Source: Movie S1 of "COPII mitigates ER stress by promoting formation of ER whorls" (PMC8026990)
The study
The authors treat cultured cells, mainly normal rat kidney (NRK) cells, with drugs that cause ER stress, and use light and electron microscopy, knockdowns and biochemistry to ask how ER membranes and ER-resident proteins respond.

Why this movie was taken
It is the live-cell part of a time course of drug treatment, alongside electron microscopy of fixed cells. NRK cells stably expressing GFP-Sec61β (green) are treated with thapsigargin (Tg), an ER stressor. Sec61β is a subunit of the Sec61 translocon, an ER-resident membrane complex, so green shows where this protein is. Single panel, one colour, live confocal imaging (Opera Phenix, 60× mode). The printed clock runs from 00:00 to 07:00, with no unit given; it is most likely hours:minutes. 16 frames; that zero is the moment of Tg addition is likely but not stated. Scale bar 5 µm. The caption gives only the movie's name, so these details come from the text and figure legend.

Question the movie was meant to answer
Does the distribution of GFP-Sec61β in the cell change during Tg treatment, and if so when, where and in what form?

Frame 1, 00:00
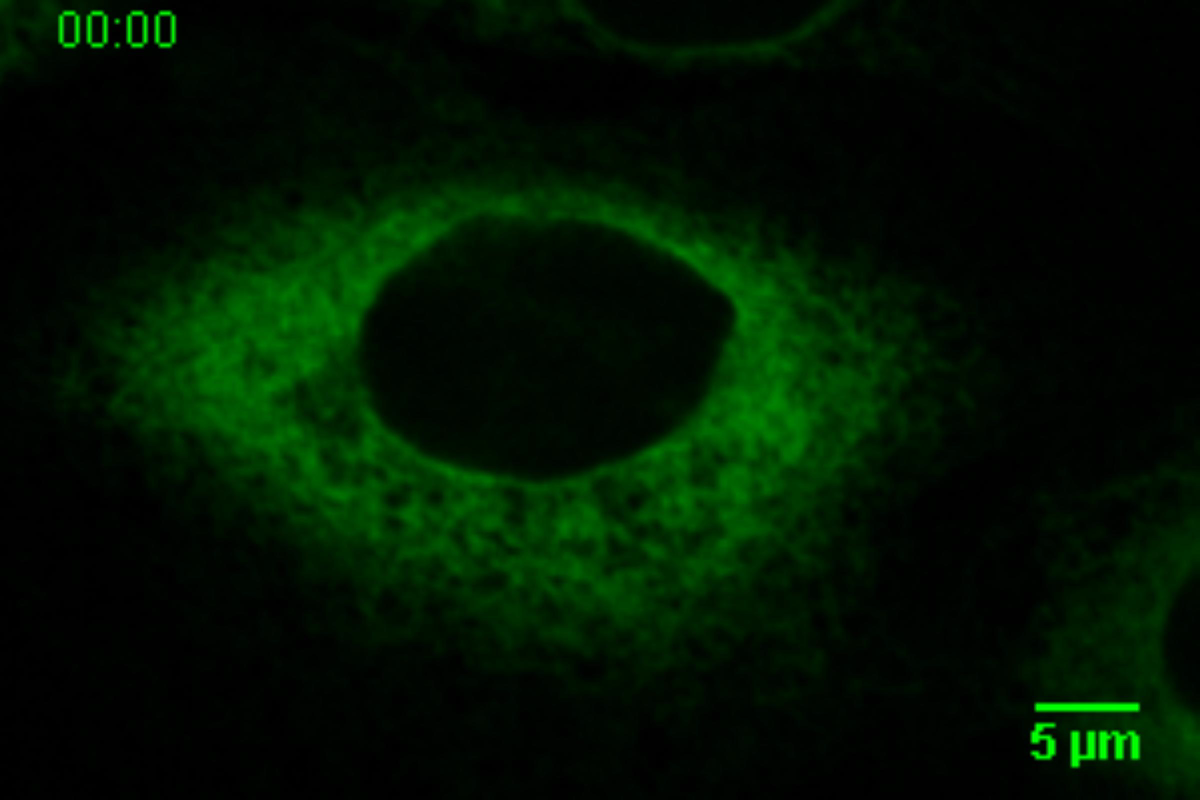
The endoplasmic reticulum of this NRK cell is one continuous membrane, running from the outer nuclear envelope through densely packed perinuclear sheets and tubules to a looser peripheral network. GFP-Sec61β sits in that membrane as a subunit of the Sec61 translocon, the channel through which new secretory and membrane proteins enter the ER, where calcium-dependent chaperones fold them. Thapsigargin is known to block SERCA, the pump that refills the ER with calcium; as calcium leaks out, chaperones falter, misfolded proteins build up, and the unfolded protein response slows translation and expands folding and degradation capacity. The experiment asks whether the translocon's membrane stays evenly spread under that stress or is reorganised, concentrated or removed.

At the start the ER looks unstressed. Sec61β lines a smooth nuclear rim, is densest in the cytoplasm flanking the nucleus, and thins outward into a fine mesh of tubules. The small dark gaps in the mesh are probably mitochondria, vesicles and other organelles that exclude ER. The nucleus is essentially empty of signal, as expected for a membrane-anchored protein, and I see no bright puncta, rings or swollen cisternae. If this is the moment of drug addition, the frame serves as the baseline.

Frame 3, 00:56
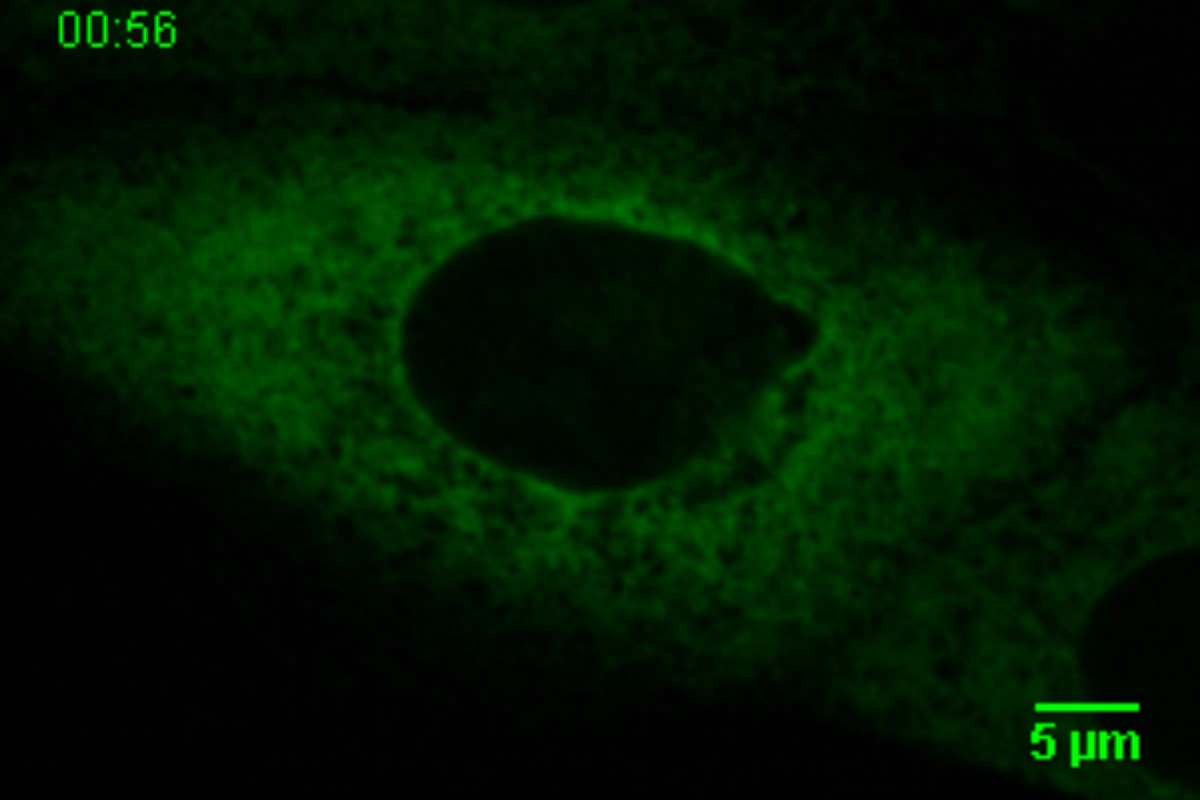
Nearly an hour in, the ER is still one connected network and has not sorted Sec61β into any separate structure. The translocon still lines the nuclear envelope and fills the surrounding mesh, with no bright puncta, rings or swollen cisternae. If the clock began at drug addition, this is informative: in other cells thapsigargin drains ER calcium within minutes, and the stress sensors are typically active within the hour. Signalling has probably started, then, while any remodelling of translocon-bearing membrane lags behind.

What did change is the ER's apparent reach. The network covers about 30% more area than at the start, extending along the cell's long axis and toward its neighbour, and Sec61β is dimmer and more even, less crowded beside the nucleus. The total Sec61β signal of the section is almost unchanged, so the dimming does not show loss of translocon. The cell may have spread and flattened, carrying its ER outward, but this is not established: the reach had shrunk at 00:28, and faint signal over the nucleus shows that the optical section has moved off mid-nucleus, where a flatter slice would show wider ER. The nucleus's pointed end has narrowed into a small nub, from changing cell shape or the different section.

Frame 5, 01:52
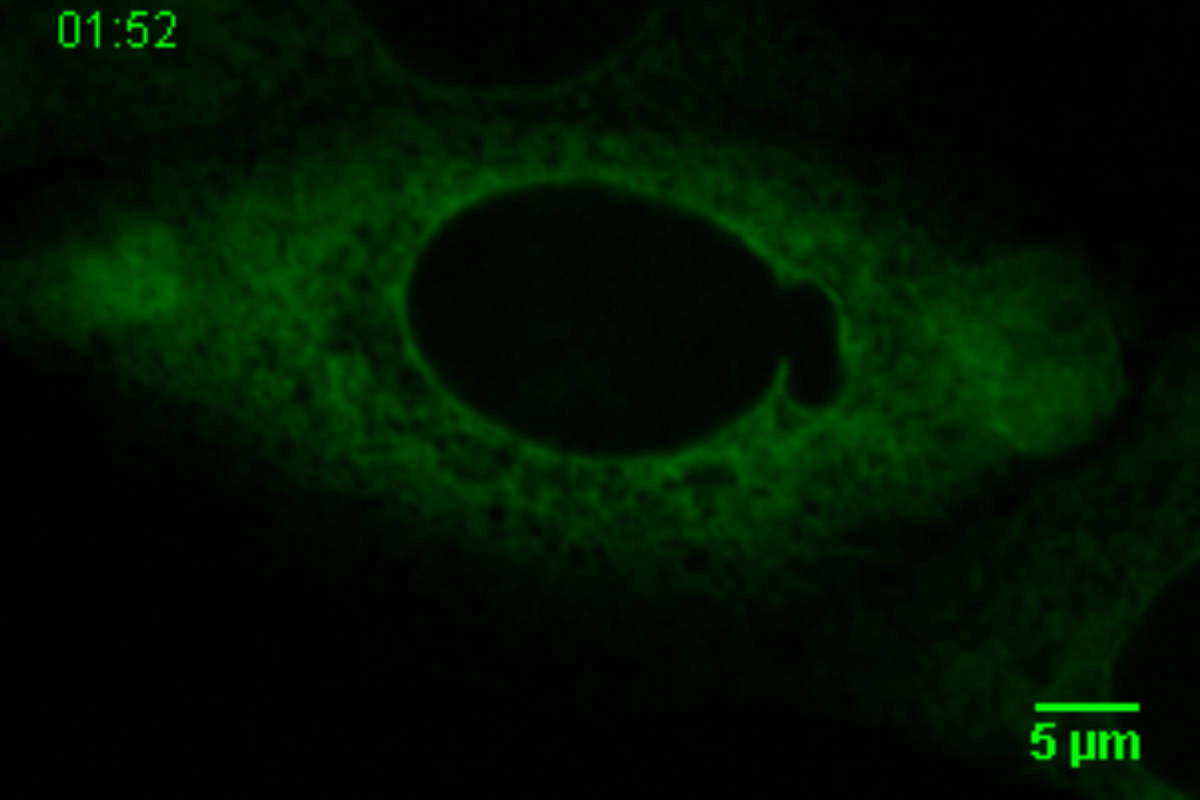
The ER is still a continuous network, but its translocon-bearing membrane is no longer evenly spread. At 01:24 Sec61β reached both ends of the cell as a near-even mesh; now it has built up there, as a compact patch at one tip and a broad, rounded lobe at the other. The patches are diffuse and merge into the surrounding mesh, so they are not clearly separate structures. They may be early membrane gathering under stress. Equally, the ends may be thickening, which would put more ER in the optical section; the rounded margin beside the neighbour fits this. The ER also reaches less far than at 01:24, but the nucleus is crisp and empty again, so a return to a mid-nuclear section could account for that without the cell retracting.

The nuclear nub has grown into a lobe still open to the main nucleus, with Sec61β lining it and an envelope fold at its neck. Its persistence and growth make real nuclear deformation more likely than a sectioning effect. Cytoskeletal tension or a weak lamina could cause it; a link to thapsigargin is unproven.

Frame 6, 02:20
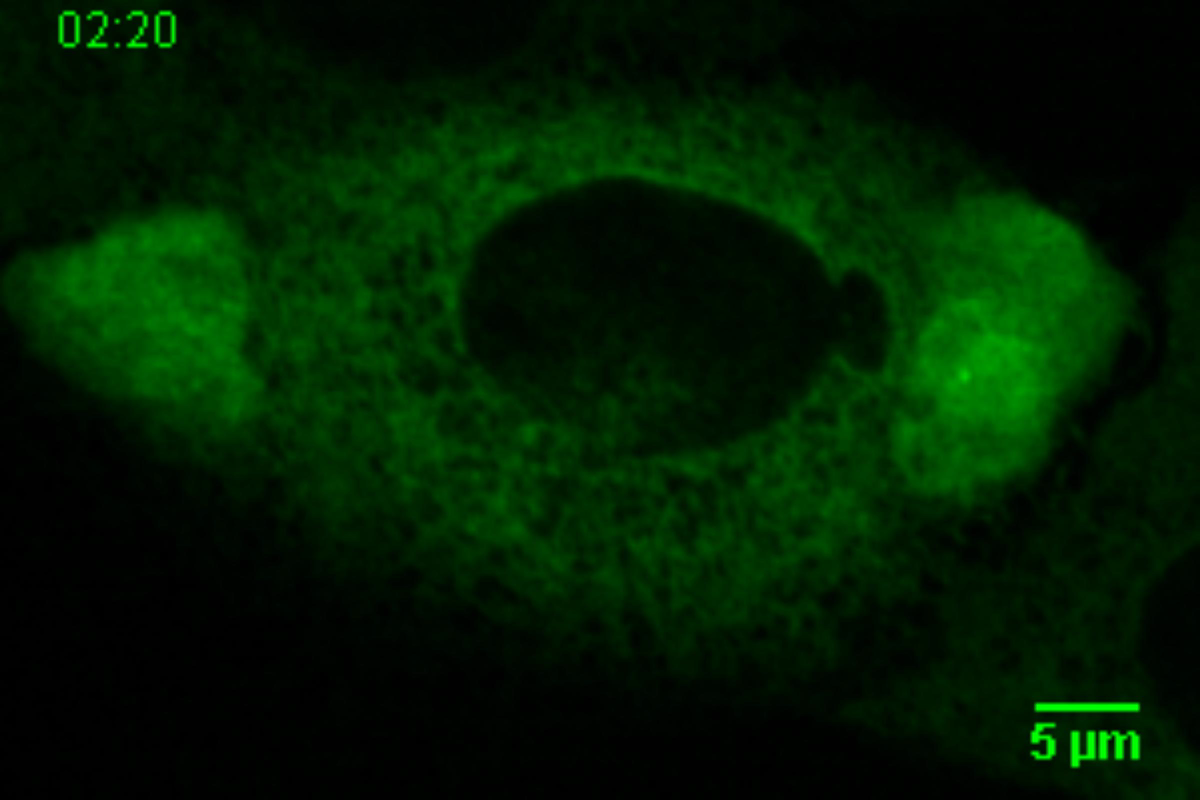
Translocon-bearing ER membrane is now concentrating at both poles of the cell, and quickly. Within 28 minutes the faint polar patches have become dense masses roughly 10 µm across, with distinct borders facing the nucleus. The dark gaps of the normal mesh are largely missing inside them, so ER is probably packed tightly enough to exclude other organelles. Whether it forms stacks, sheets or tangled tubules is unresolved here. The central mesh persists without obvious dimming, so the source of the membrane is unclear. Redistribution seems likelier than rapid new synthesis, since ER stress usually slows translation.

The sharper borders strengthen the case for ER gathering, though thickened cell ends remain possible. ER texture now overlies the lower nucleus, showing a changed optical section; this may exaggerate the masses and explain the smaller nuclear lobe. One mass contains a tiny bright punctum, possibly more compact membrane, but it must persist to count as a distinct structure.

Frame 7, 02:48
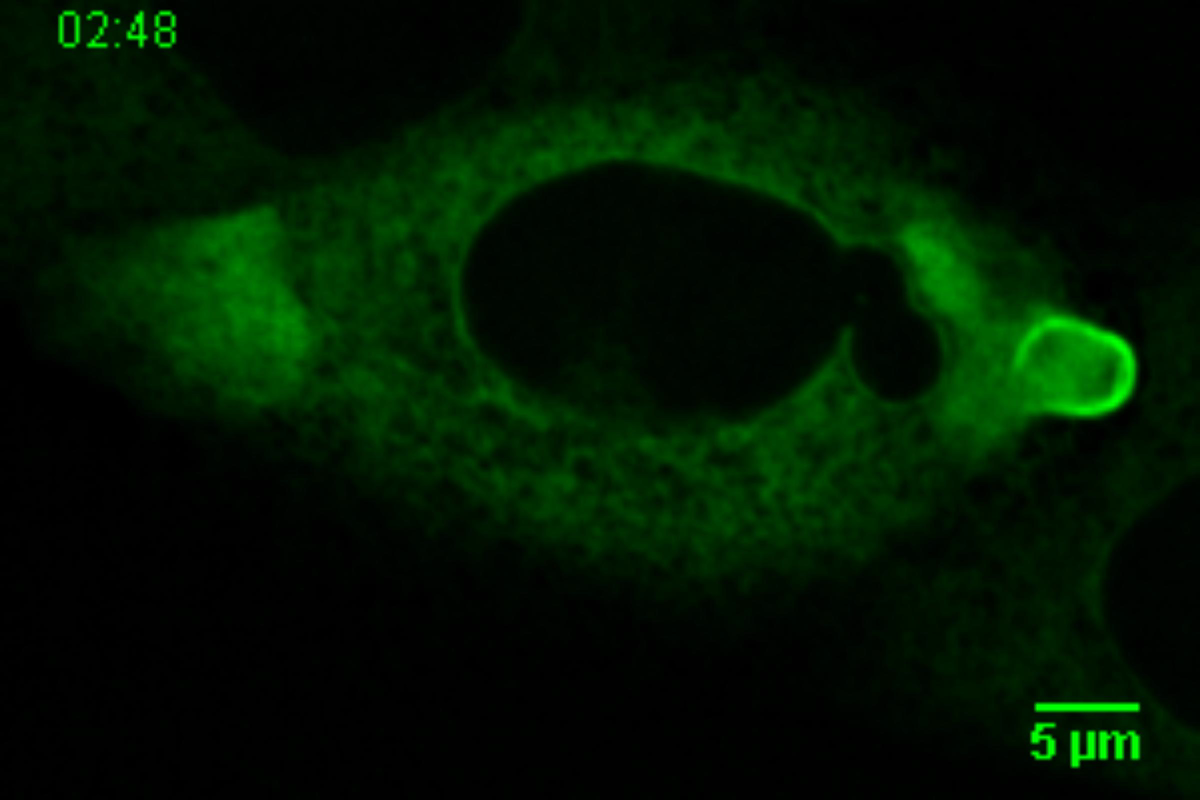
Translocon-bearing ER has now reorganised into a distinct structure at the pole beside the neighbour: a thin, bright Sec61β shell about 5-6 µm across, partly enclosing moderately dense ER. It appeared within 28 minutes as the broad mass there shrank, leaving a bar-shaped remnant beside the nuclear lobe, so the gathered membrane probably fed the shell. A rim this bright suggests several closely stacked cisternae, perhaps curling into a whorl, but light microscopy cannot count layers. The shell is open toward the nucleus, so it may be incomplete and still connected to the network. ER pressed against the plasma membrane could explain its outer edge, but less easily the arm curving back into the cytoplasm.

The opposite mass remains diffuse and has shifted inward, so the poles are out of step. The earlier punctum cannot be traced into the shell. The nuclear lobe is rounder and larger, still joined to the nucleus, supporting real deformation.

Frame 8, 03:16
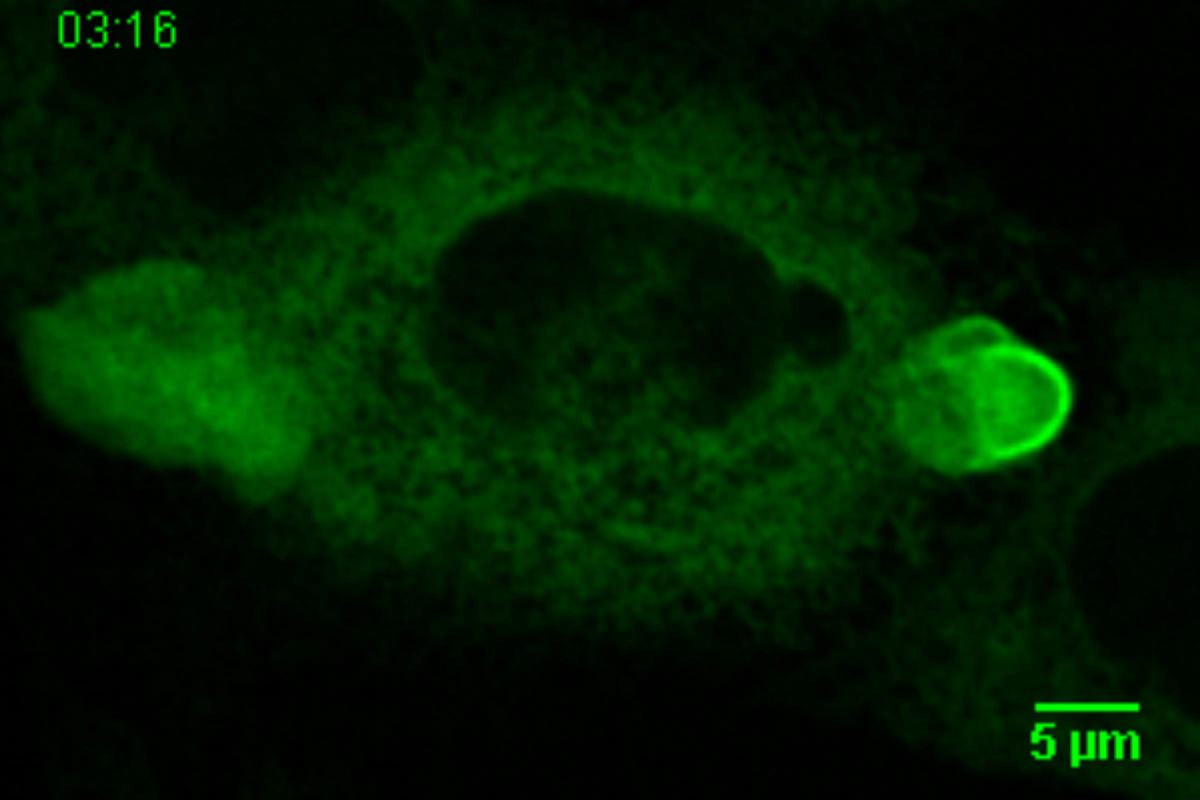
The translocon-bearing shell has persisted and become part of a larger compact body, about 8-9 µm across, so it is a lasting ER structure. Its brightest rim is now a crescent facing away from the nucleus. Sec61β fills the interior more densely, a thinner second loop has appeared on one flank, and the nucleus-facing side remains diffuse. The bar-shaped remnant is gone, probably drawn into this body, though a different optical section could hide it. Nested curved rims fit ER cisternae stacking and bending around gathered membrane, but layers cannot be counted. Faint ER strands lie beyond the crescent; if they belong to this cell, the rim is not simply ER pressed against the plasma membrane.

The opposite mass has become a brighter, sharply bounded lens about 14 µm long, with few mesh gaps and no shell, so that pole still lags. ER texture again overlies the nucleus, indicating a focal change; the smaller nuclear lobe therefore does not show recovery.

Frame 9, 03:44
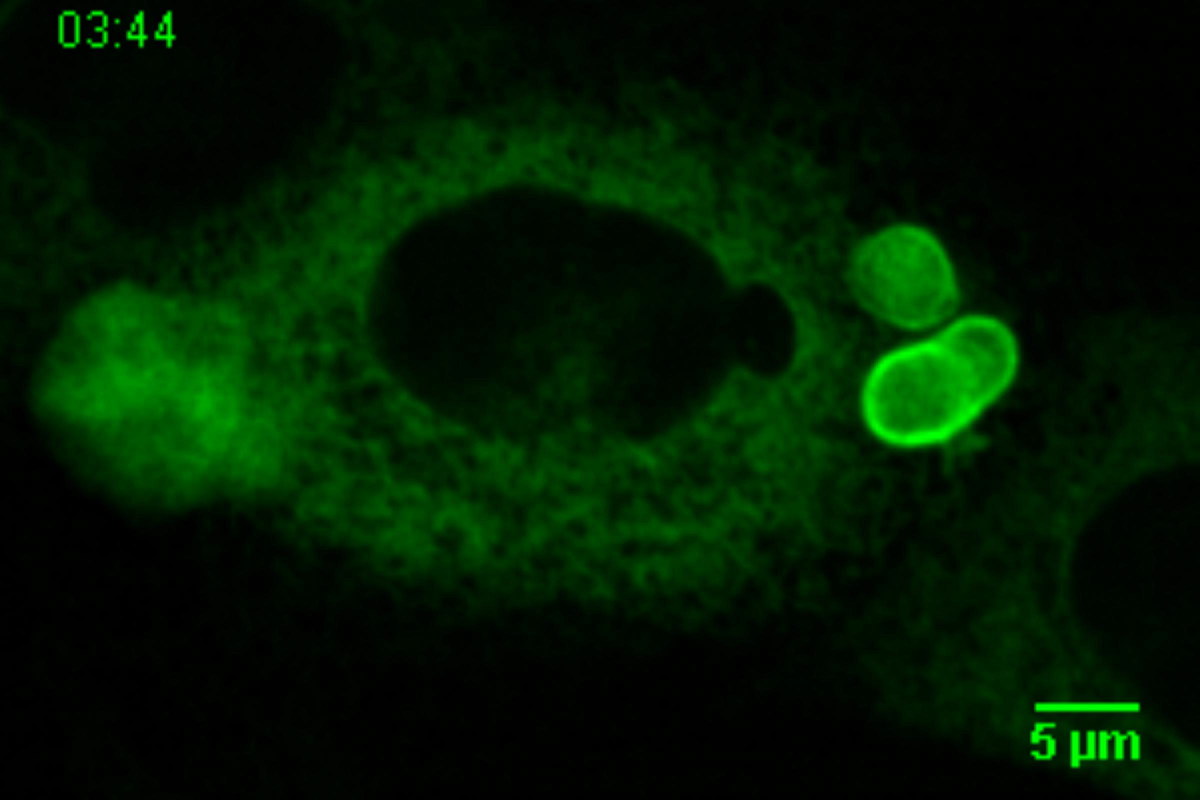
The translocon-bearing ER beside the neighbour has now been packaged into closed, rounded bodies. The single open-sided mass is replaced by a bilobed body about 8 µm long, with a bright Sec61β rim all the way round, and a dimmer, thinner-rimmed sphere about 5 µm across. The mass probably split as its cisternae curled shut, with the earlier side loop perhaps becoming one lobe, but 28 minutes is too long to trace which part became which. Sec61β also fills the interiors more densely than the mesh, which argues against simply swollen cisternae, whose lumens should look dark; enclosed or layered membrane fits better, as in a whorl. Dark gaps largely separate the bodies from the network, though a few strands touch the bilobed one, so continuity is unresolved. ER-packed blebs of the cell edge remain possible without a plasma-membrane marker.

The opposite mass has rounded up but blurred, still without a shell. The nuclear lobe persists on a clear neck.

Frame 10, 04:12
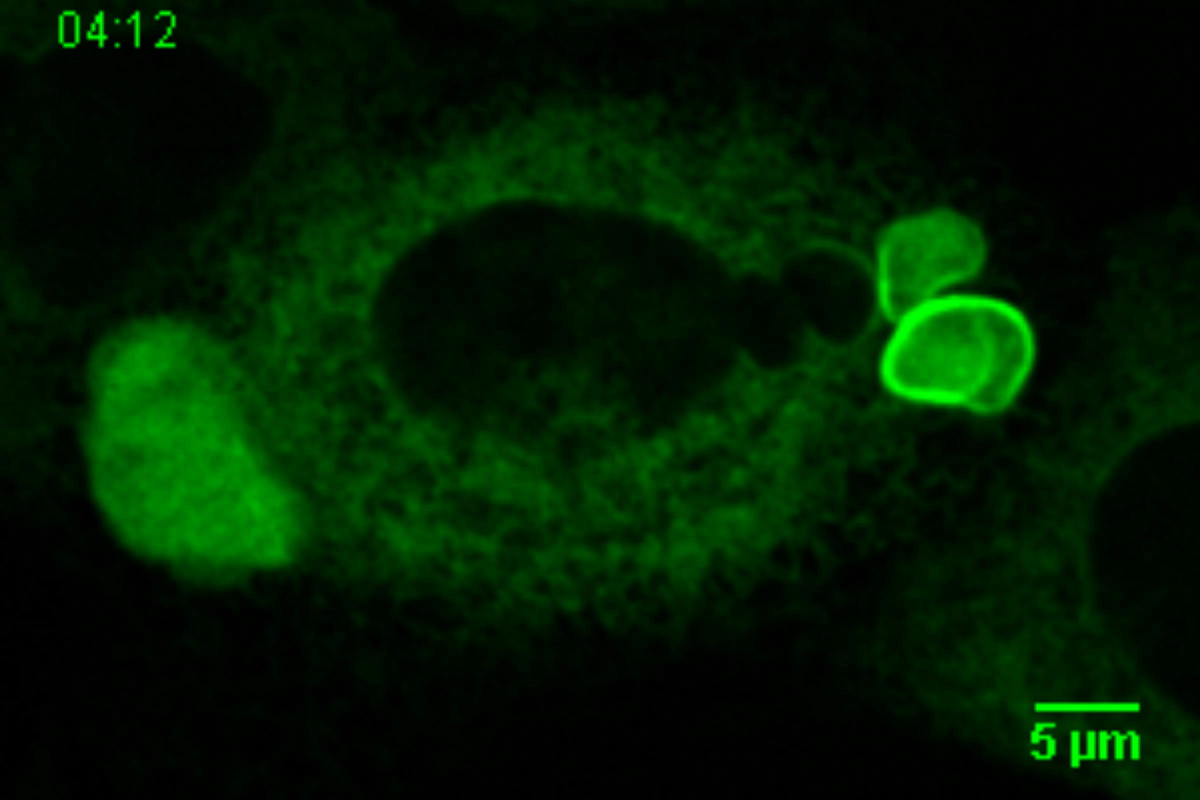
Translocon-bearing ER at the far pole has condensed into a compact, bean-shaped mass about 13 µm long, sharply bounded, nearly uniform in Sec61β and without mesh gaps. It resembles the lens seen at 03:16, so the blur at 03:44 was probably focal rather than loosening. It still lacks a bright rim, suggesting that packing membrane together and wrapping it into a shell are separable steps, or that the two poles gather ER differently.

The rimmed bodies beside the neighbour persist but remodel. The bilobed one is shorter and rounder, with a curved rim now inside its outline; one lobe may be folding into the other, as nested cisternae would, though overlapping lobes would look the same. The smaller body has lost its spherical shape and is pressed against it, so these membranes remain pliable.

Next to the nuclear lobe, a second dark compartment about 4-5 µm across has appeared, thinly lined by Sec61β and reaching the bodies. It could be a further nuclear bulge or a dilated ER cisterna; without a DNA marker, I cannot tell.

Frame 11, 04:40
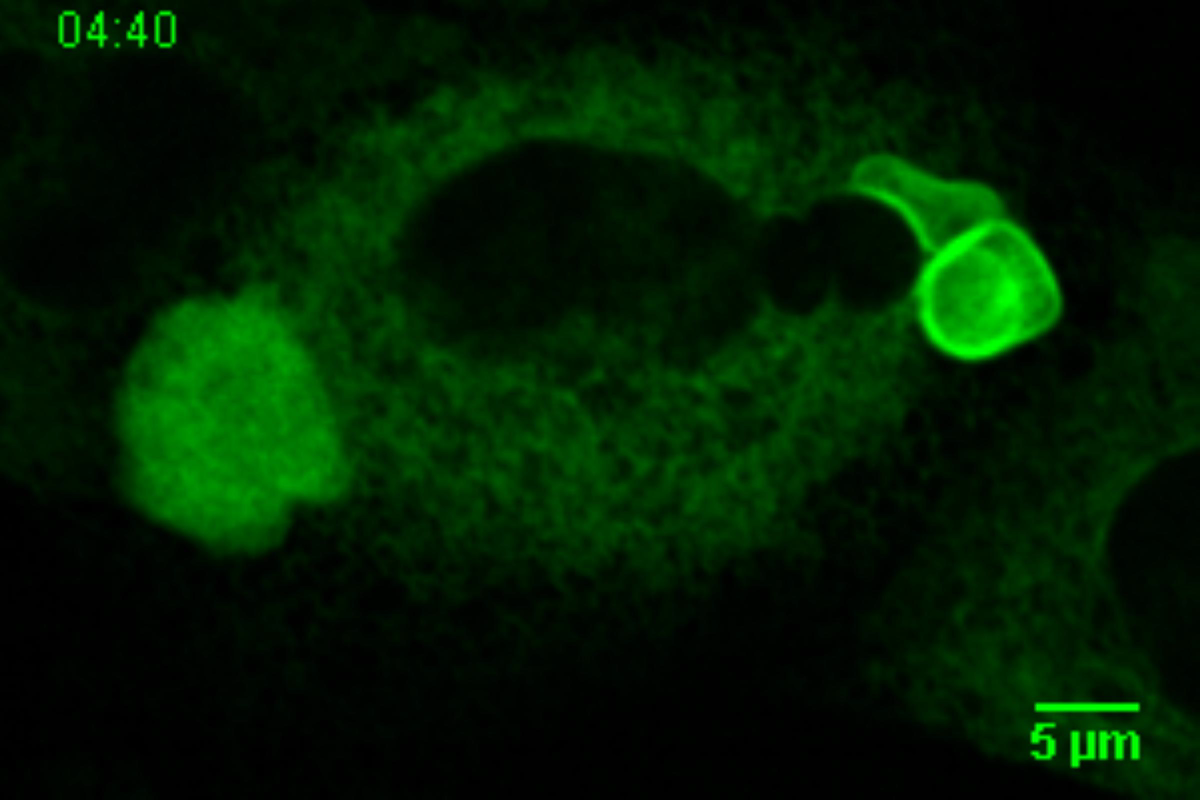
The rimmed ER bodies beside the neighbour persist, but their membranes are still being reshaped. The smaller body has stretched from a compact lump into a strip about 8 µm long that cups the dark compartment. Its Sec61β rim is brightest on that concave face, so ER cisternae are probably stacked or flattened there, perhaps bent by the compartment as it pushes outward. The larger body remains closed and about 7 µm across, with its internal curved rim still visible and a brighter patch beside it. That persistence favours nested or folded membrane over a chance overlap of lobes, though it doesn't exclude overlap.

The dark compartment has enlarged to roughly 5-6 µm and now seems to open into the nuclear lobe, with only short cusps of ER between them. A second nuclear bulge is therefore more likely than a dilated cisterna, though this still needs a DNA marker.

The far mass is rounder and notched, still uniform and without a rim. The surrounding network persists, so ER gathering remains local.

